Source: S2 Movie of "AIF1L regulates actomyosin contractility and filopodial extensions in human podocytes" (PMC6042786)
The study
The authors ask what AIF1L, an actin-bundling protein, does in podocytes, the epithelial cells of the kidney filter. They removed the gene with CRISPR/Cas9 in a conditionally immortalized human podocyte line and compared knockout clones with non-mutated wild-type clones.

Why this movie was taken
It is the knockout half of a pair (S1 Movie is the wild type), made to follow the cell membrane in living cells. It shows AIF1L knockout podocytes in culture (label "AIF1L KO"; which clone is not stated). Single panel, phase contrast with a 63x objective, in a heated, CO2-controlled chamber; no fluorescent marker, so grey levels reflect optical density and thickness, not a specific protein. No drug treatment is mentioned. The printed clock runs from 00:00 to 09:58 min over 300 frames, so about 2 s per frame. No scale bar is visible in the frames seen.

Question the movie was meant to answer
How do the cell edge and any thin membrane extensions (filopodia) behave over time in a podocyte lacking AIF1L?

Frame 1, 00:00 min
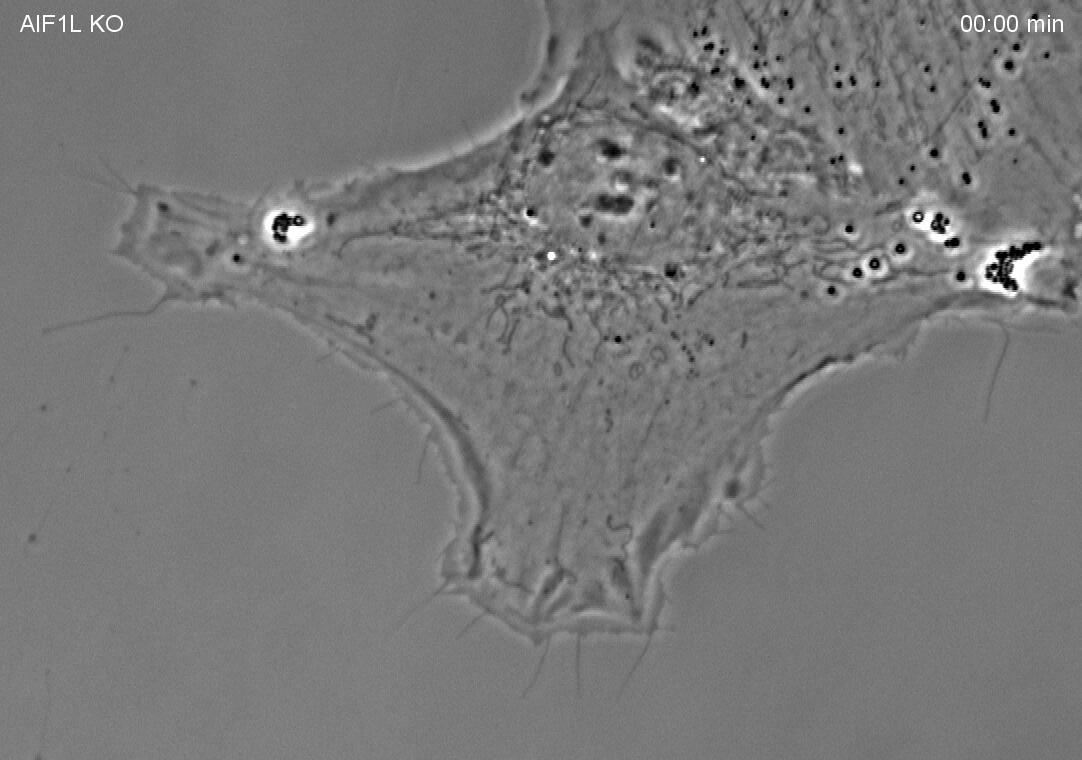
A spread human podocyte without AIF1L is held out between a few anchored corners, and the experiment asks how its edge behaves without this actin bundler. In the kidney, podocytes depend on actin to shape the interlocking foot processes of the filter; cultured cells like this lack that architecture, so the free edge serves as a readout of actin control. In cells generally, branched actin pushes out flat lamellipodia, parallel bundles support filopodia, and myosin-driven tension along contractile bundles pulls the edge inward between adhesions.

The cell fits that layout now. Its margin curves inward between a narrow arm, a broad lower lobe and the side meeting what is probably a neighbour, and the thickened curved borders are probably under tension. Fine, filopodium-like extensions project mainly from the arm tip and lower lobe, with a long one on the underside near the neighbour; some could instead be retraction fibres, left attached as the edge withdrew, and only motion can separate the two. Inside, a nucleus with dense nucleoli sits among thread-like organelles, most likely mitochondria, while dense round bodies, perhaps lipid droplets or lysosomes, cluster toward the neighbour and in the arm. The cell looks well spread and intact, but one frame cannot show what AIF1L loss changes.

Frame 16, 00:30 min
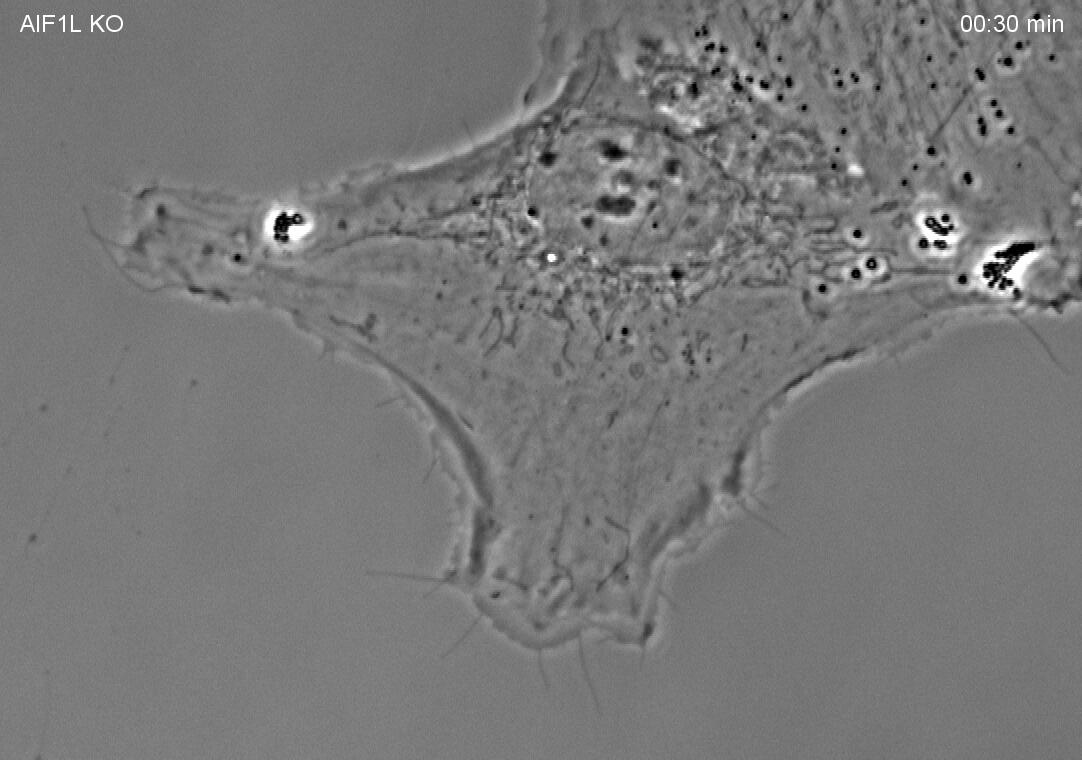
The podocyte's long extensions are sweeping while its body stays spread, so its thin protrusions are turning over much faster than its overall shape. The one on the underside near the neighbour pivots at its base from one side to the other while keeping much of its length, and the one low on the arm swings up around the arm tip. A retraction fibre stuck down at its far end should stay put, so these two are better read as free-ended filopodia. Actin flow or motors at the base could swing them, as known in other cells, though fluid motion may contribute.

The lower lobe's margin becomes a smoother, slightly advanced rim, probably by branched actin assembly, while a filopodium at its corner now points sideways. Near the neighbour, small pointed edge projections flatten back. Inside, dense bodies regroup, probably through motor-driven transport. So filopodia remain mobile without AIF1L; whether their motion is abnormal needs the wild type.

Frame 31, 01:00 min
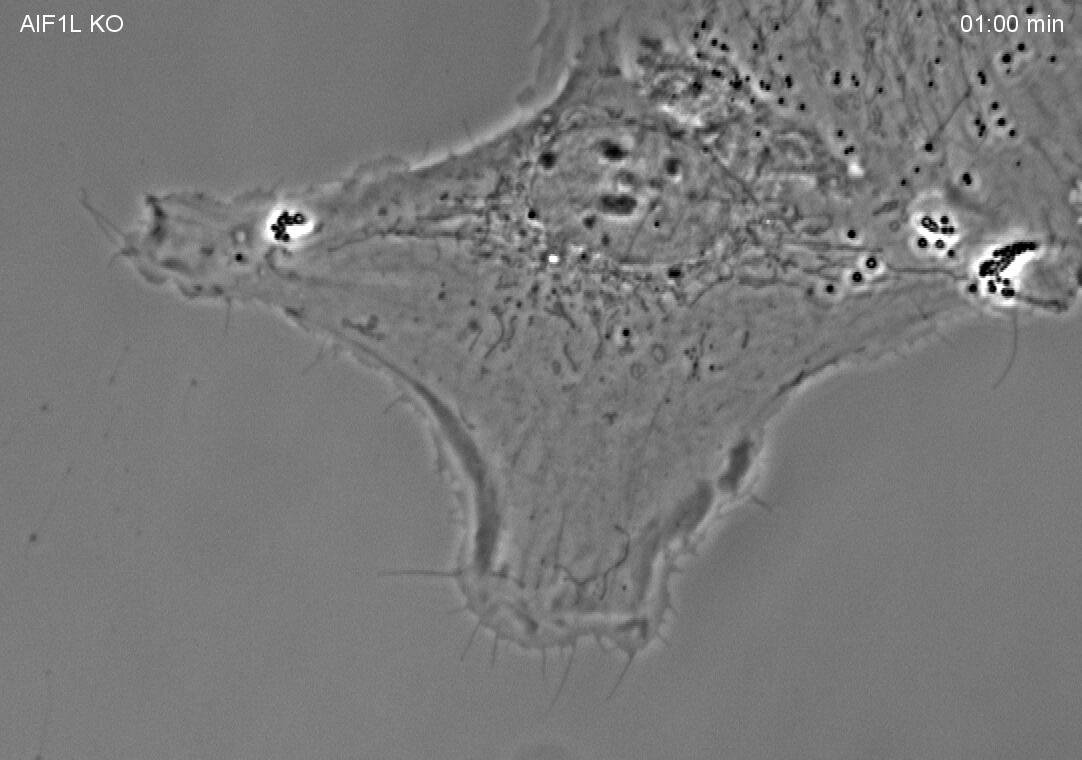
The podocyte is rearranging its edge locally while its anchored shape holds. On the lower lobe, the smooth advancing rim becomes a wavier margin with more short spikes. Its neighbour-facing corner now carries a longer filopodium, and a fold-like ridge crosses behind the rim. Branched actin probably pushed the sheet out and bundles now project from it, while part of the sheet lifts or draws back as a ruffle. Without AIF1L, this cell can therefore still form thin extensions, presumably using other bundlers such as fascin-1, without which cultured mouse podocytes fail to form filopodia (PMC5577297).

The long filopodium near the neighbour swings within the first several seconds, then mainly flexes about a steady base, curving, partly straightening and curving again at similar length. That supports a free end and a flexible shaft; fluid motion could explain the flexing as well as actin or motors could. The sideways filopodium at the lobe's far corner, toward the arm, stays nearly fixed by contrast, so it may be attached. Along the neighbouring concave border, the thickened band looks more continuous, but phase contrast cannot show whether tension rose.

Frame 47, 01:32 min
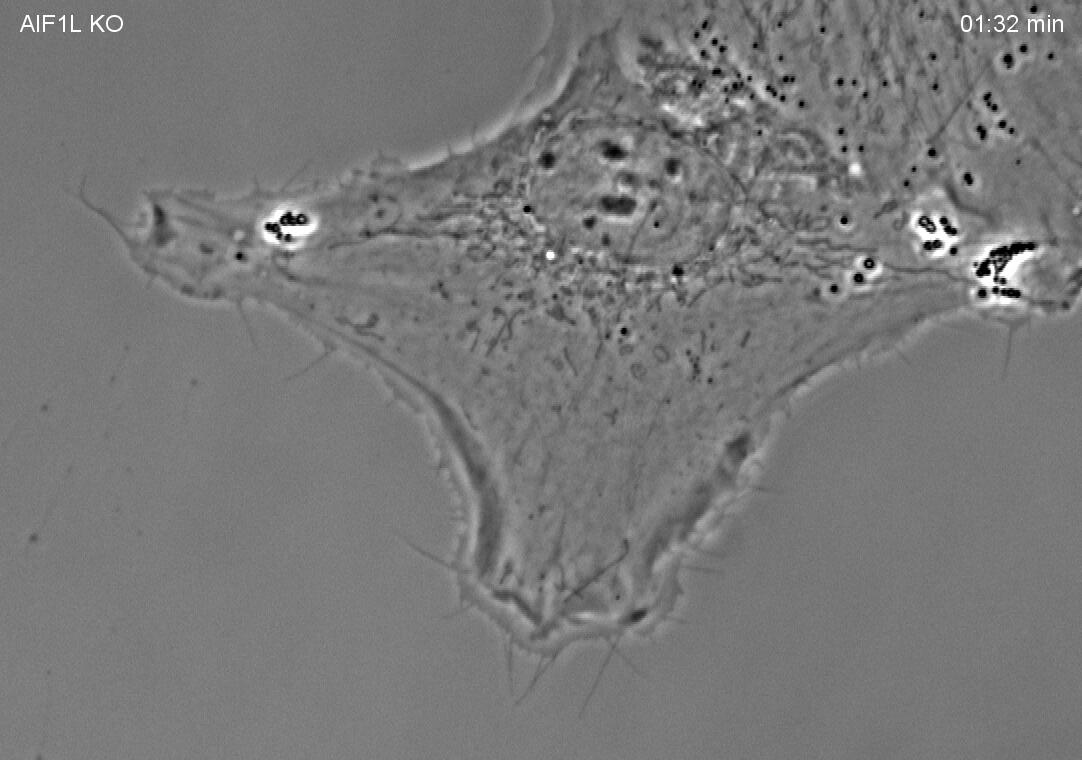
The podocyte keeps making and remodelling filopodia around its fixed outline, so without AIF1L its edge is still assembling bundled extensions. Fine spikes become more evident on the upper and lower borders of the arm and on the neighbour-facing flank of the lower lobe, and one below the arm lengthens. Formins or Ena/VASP with other bundlers such as fascin probably build them, as in other cells.

The lobe's sideways filopodium, after staying almost level, tilts toward the cell body late in the interval. That weakens my suggestion that it was attached: its tip is either free or has just let go. Near the neighbour, the long filopodium straightens and shortens slightly while its base widens into a small fork, perhaps from membrane spreading or a second spike beside the shaft.

At the lobe's tip, a dense fold sharpens just behind the rim, probably a ruffle as the sheet lifts or is drawn back, while the rim itself gains little ground.

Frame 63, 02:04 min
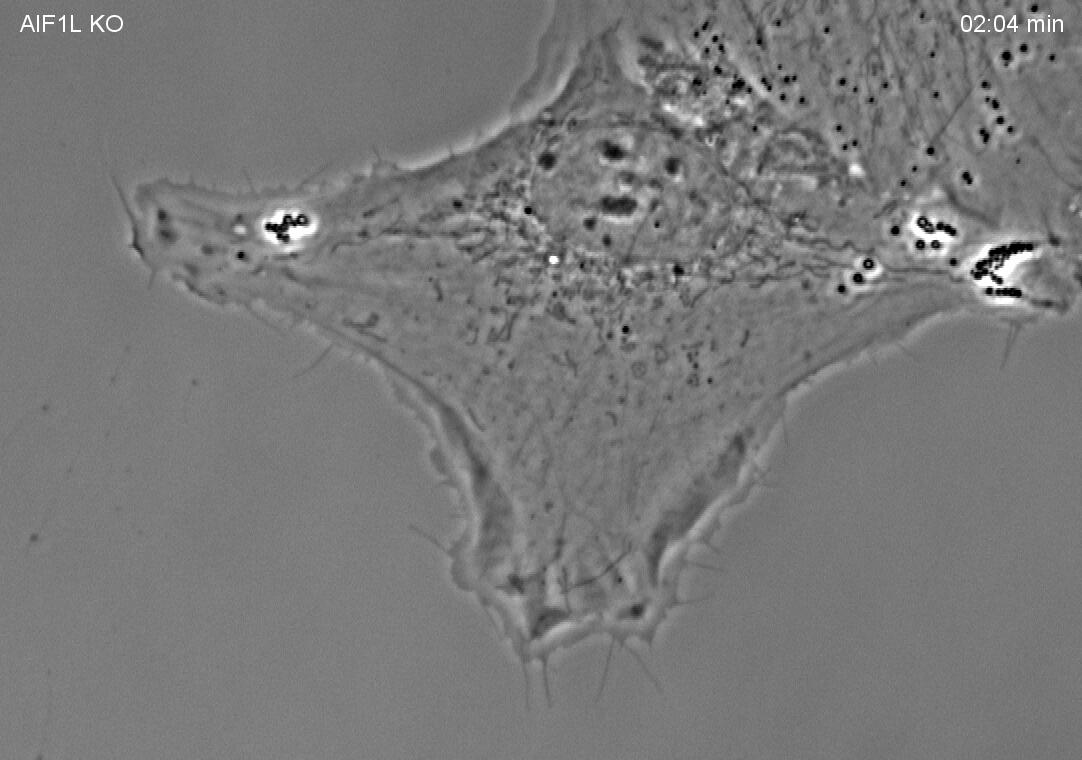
The podocyte is reshaping thin sheet and filopodia together, while its nucleus and overall anchored outline barely change. At the arm tip, the sheet spreads slightly outward and the long filopodium turns steeper, its lower part now lying along the margin. Probably branched actin is filling in beside the bundle; the dense patch behind it shrinks, as expected if a fold had flattened.

On the lower lobe, the dense fold breaks into compact patches within seconds, supporting a ruffle rather than a stable stress fibre. The outer corner swells into a rounded bulge beside the sideways filopodium, and the adjacent thickened band becomes broader and more diffuse; whether its tension fell cannot be read from phase contrast. Filopodia at the lobe tip swing from slanted to nearly straight outward, and another now splays away from them.

A fine spike appears on the neighbour-facing border, while one beneath the arm is lost. Without AIF1L, filopodia are thus gained, lost and reoriented within about half a minute.

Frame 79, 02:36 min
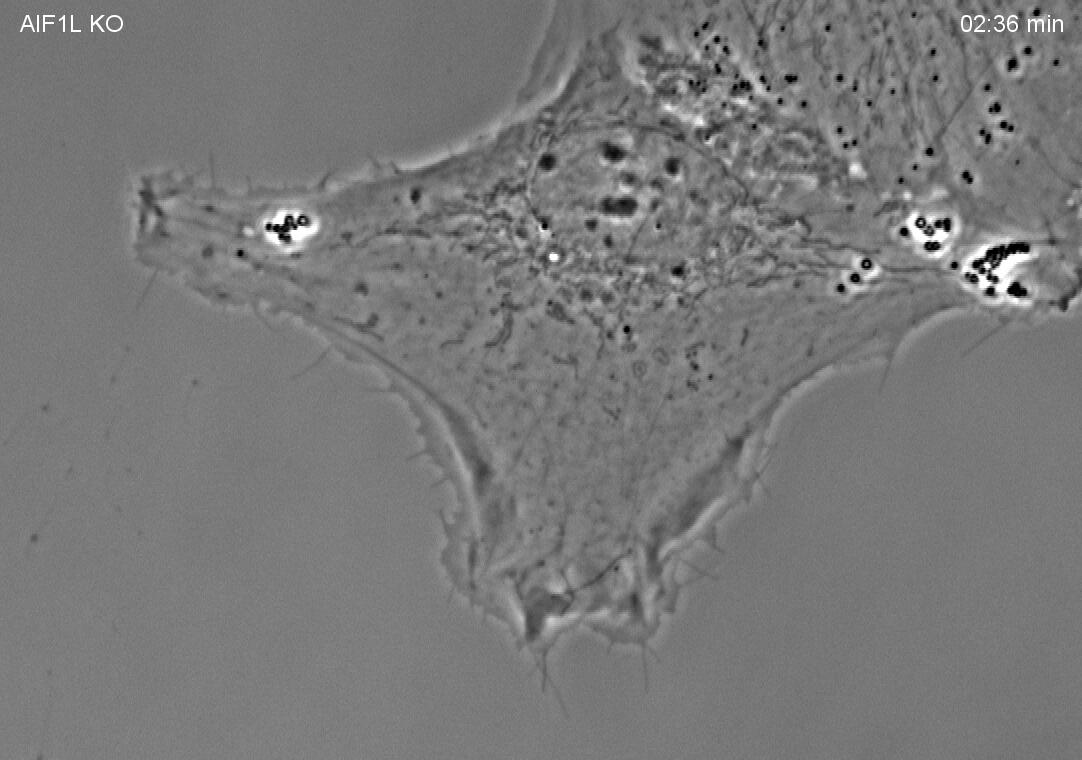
The podocyte is now folding its thin sheet at both free ends while trading long filopodia for short ones, so without AIF1L its edge remains in rapid turnover. At the arm tip, a dense, spiky ridge builds late in the interval where the long filopodium lay along the margin; probably the newly spread sheet has ruffled, gathering that bundle with it. The lower lobe's dense patch likewise thickens, suggesting renewed folding with little gain in ground.

At the lobe's far corner, the rounded bulge spreads around the base of the sideways filopodium, leaving only its outer part exposed. From about 02:28 this remaining shaft swings up to lie along the flank, where it is hard to separate from the edge but not lost. The bulge itself becomes ragged with short spikes. Fewer long filopodia remain at the lobe tip.

Near the neighbour, the long filopodium swings toward the lobe again, supporting a free end. The fine spike on the adjacent border lengthens as a small web of membrane spreads at its base, consistent with bundled and branched actin growing together. Such coupling evidently does not require AIF1L, though its efficiency cannot be judged here.

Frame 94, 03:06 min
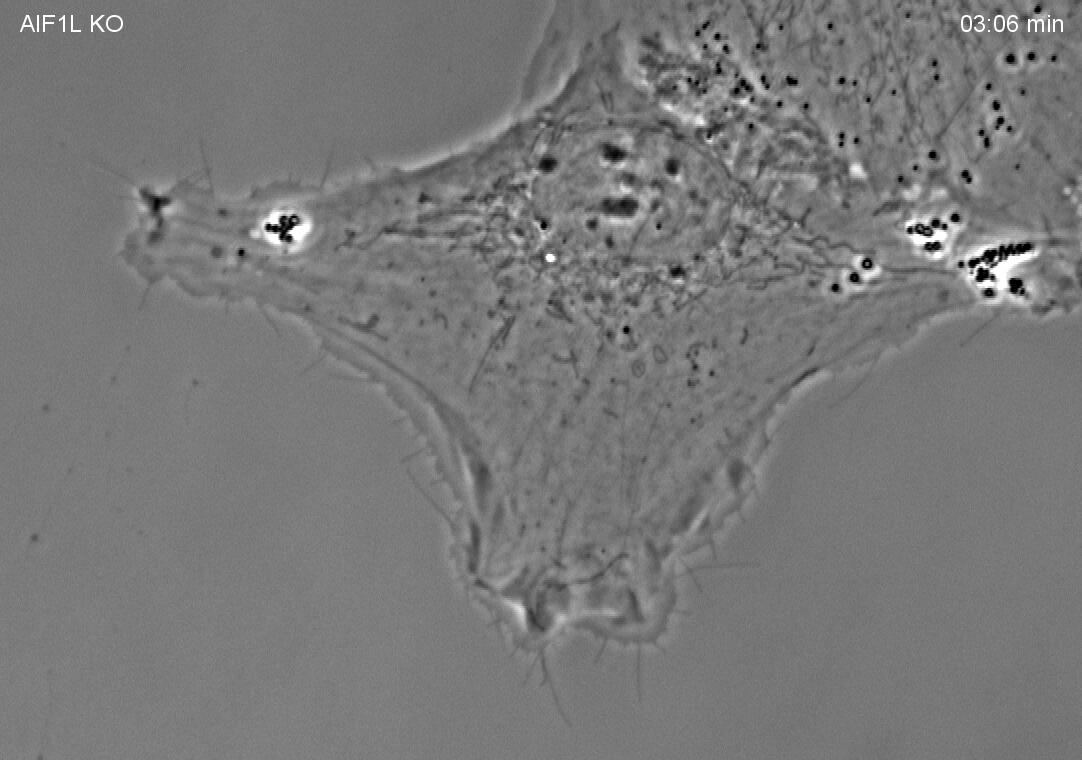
The podocyte is flattening its lower lobe's ragged edge while keeping long filopodia, so the earlier shift toward short ones does not last. At the lobe's far corner, the bulge draws inward and the filopodium that lay along its flank swings out again and stands out farther with time, probably because sheet has left its base and perhaps because the bundle grows. It has survived the sheet that partly covered it.

At the neighbour-facing corner, the spiky edge becomes a smooth, rounded rim, probably refilled by branched actin. A second long, sideways shaft shows from the flank just above it within about 4 s, near 02:54. Growth in other cells is usually far slower, so this one more likely swung into focus.

At the arm tip, the spiky ridge condenses into a compact knot, consistent with a ruffle folding back, while spikes above it stand out farther. Near the neighbour, the small web flattens, and the spike rising from it, now long, curves and tilts to lie close to the border.

Straight fibres, probably stress fibres, emerge across the lobe around mid-interval. A likely focus shift toward the substrate means they need not be new, nor the fading flank band a loss of tension.

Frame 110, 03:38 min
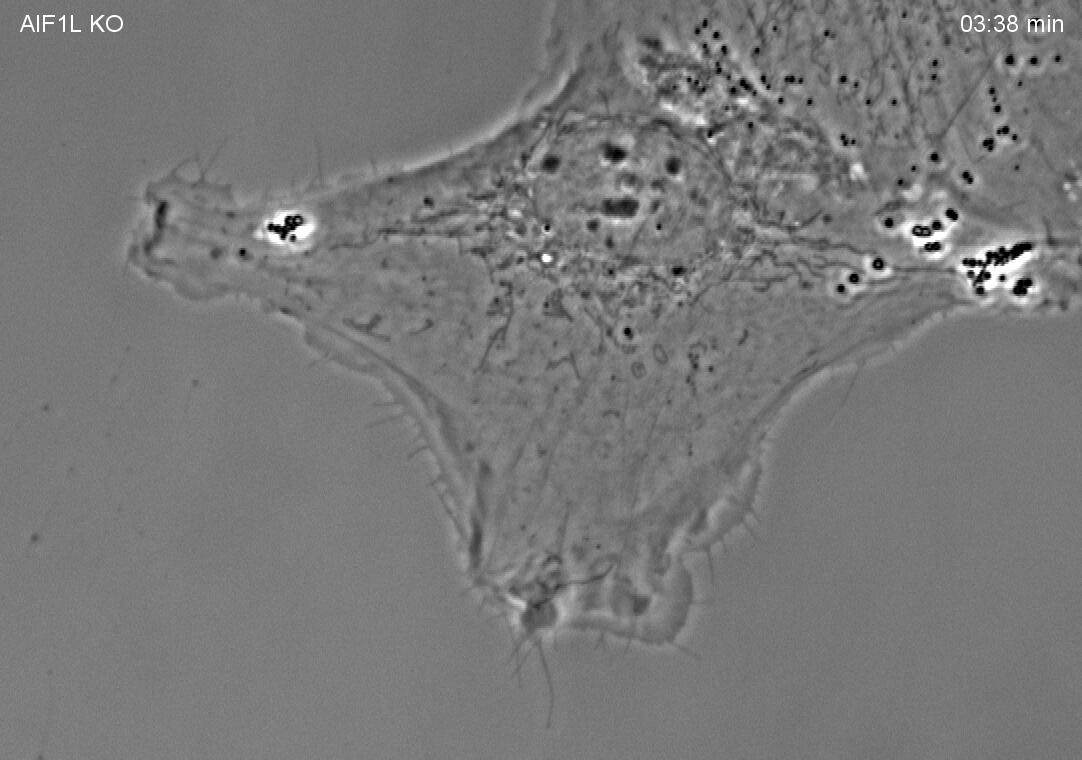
The podocyte is refilling its thin sheet at both free ends without losing its anchored shape. At the arm tip, membrane spreads over the upper border and webs the bases of spikes that stood out separately, while the compact knot stretches into a dense ridge across the arm. Branched actin probably advances the sheet between bundles, with the ridge a ruffle trailing behind it.

The lower lobe's neighbour-facing corner pushes out as a broad, smooth rim. The long sideways shaft above it vanishes within a few seconds, by about 03:10, as abruptly as it came, which again fits a swing out of focus. A short sideways spike lower on the same corner behaves differently: its tip moves outward steadily with the rim, so its exposed length hardly changes. Bundle and sheet are probably elongating together. At the lobe tip, the longest filopodium swings from slanted to nearly straight outward.

Near the neighbour, the older long filopodium fades by about 03:16. The spike that rose from the web stays close to the border at first, then swings steeply away within about 6 s and later tilts partly back. That again fits a free-ended shaft, moved by forces at its base or by fluid. Without AIF1L, sheet growth and filopodial movement thus continue together.

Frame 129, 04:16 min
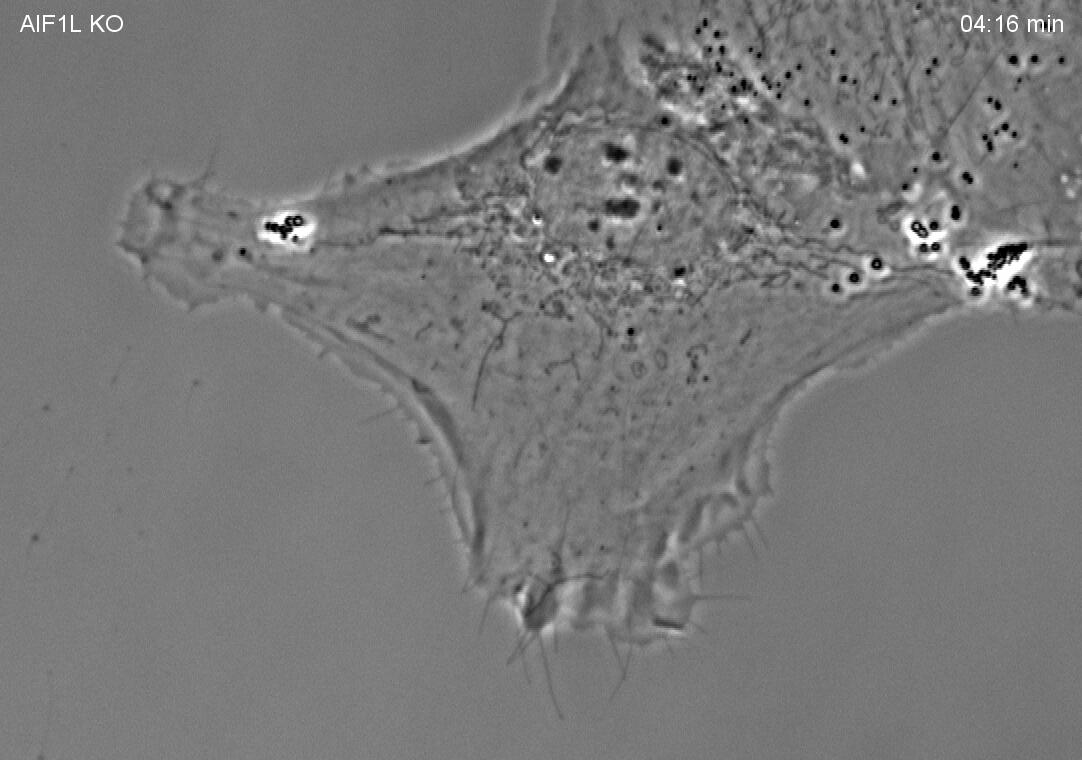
The podocyte is crumpling the lobe sheet it had just spread, while its arm tip moves outward, so its two free ends are out of step. At the lobe's neighbour-facing corner, the smooth rim breaks into several folds within about 20 s and then gathers a dense ridge at its very edge. The adjoining flank becomes scalloped around its spikes. Probably the sheet lifts and is drawn back by actin flow faster than branched assembly replaces it.

The short sideways spike on this corner lengthens steadily into a long filopodium: its tip keeps advancing at an even pace after the rim beside it stops, at about 03:46, so its exposed length more than doubles by 04:16. That gradual extension fits actin assembly at the tip far better than a swing into focus. More long shafts also project from the lobe tip. The long spike near the neighbour swings down against the border within about 6 s and stays unseen; it may be hidden along the edge, retracted or out of focus.

At the arm tip, the dense ridge disperses, leaving a small knot at the upper corner, as the margin advances. Without AIF1L, the sheet still cycles between spreading and folding, and a filopodium can lengthen while sheet growth stalls.

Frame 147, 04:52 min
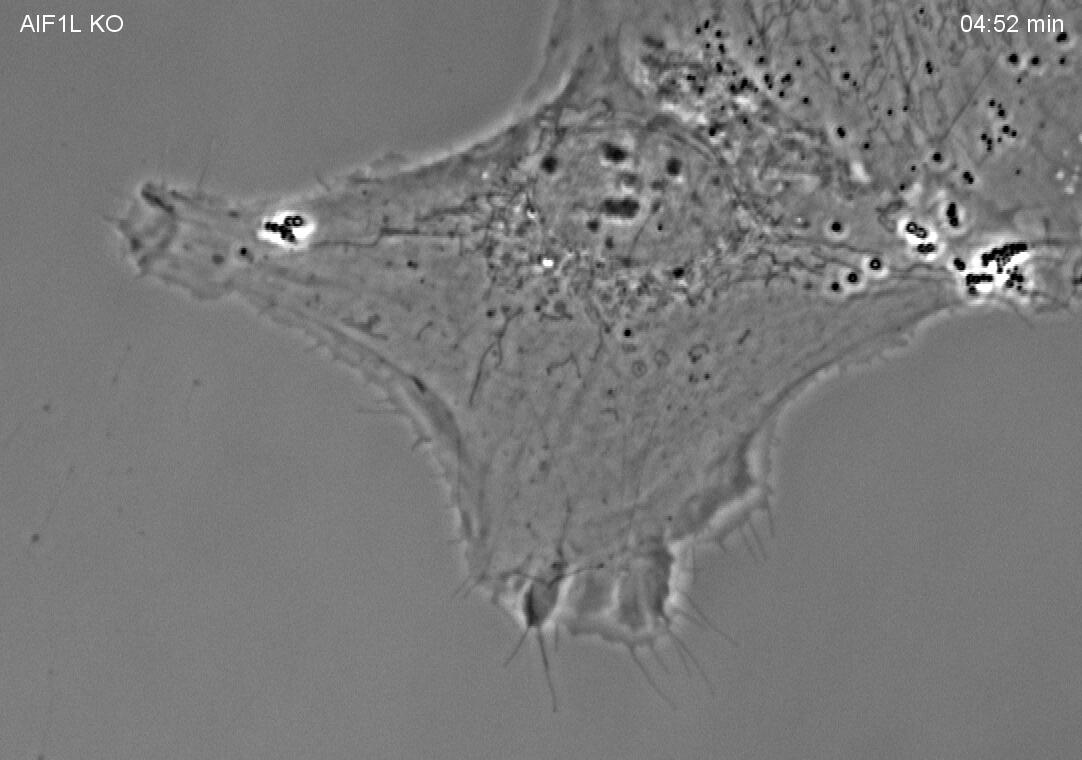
The podocyte is drawing back the crumpled corner of its lower lobe while keeping the filopodia rooted there. Within about 20 s, the dense ridge at the corner's edge disappears, the margin moves inward and upright folds gather behind it. Probably the lifted sheet is carried back by actin flow faster than branched assembly restores it. On the adjoining flank, the separate folds merge into one dense band behind a smoother rim, while a row of parallel spikes holds its position, so that edge folds without retreating.

The lobe's sideways filopodium keeps extending until about 04:26, stays nearly level until about 04:40, then tilts steeply outward beside more distinct shafts at the tip. It first lengthened from this corner and then outlasted the sheet around it, so its bundle is more persistent than the neighbouring branched network.

At the arm tip, the knot lengthens into a short dense rod and spikes stand out as the sheet between them narrows. Without AIF1L, this cell's filopodia can persist while the sheet beside them withdraws; only the wild type can show whether that is unusual.

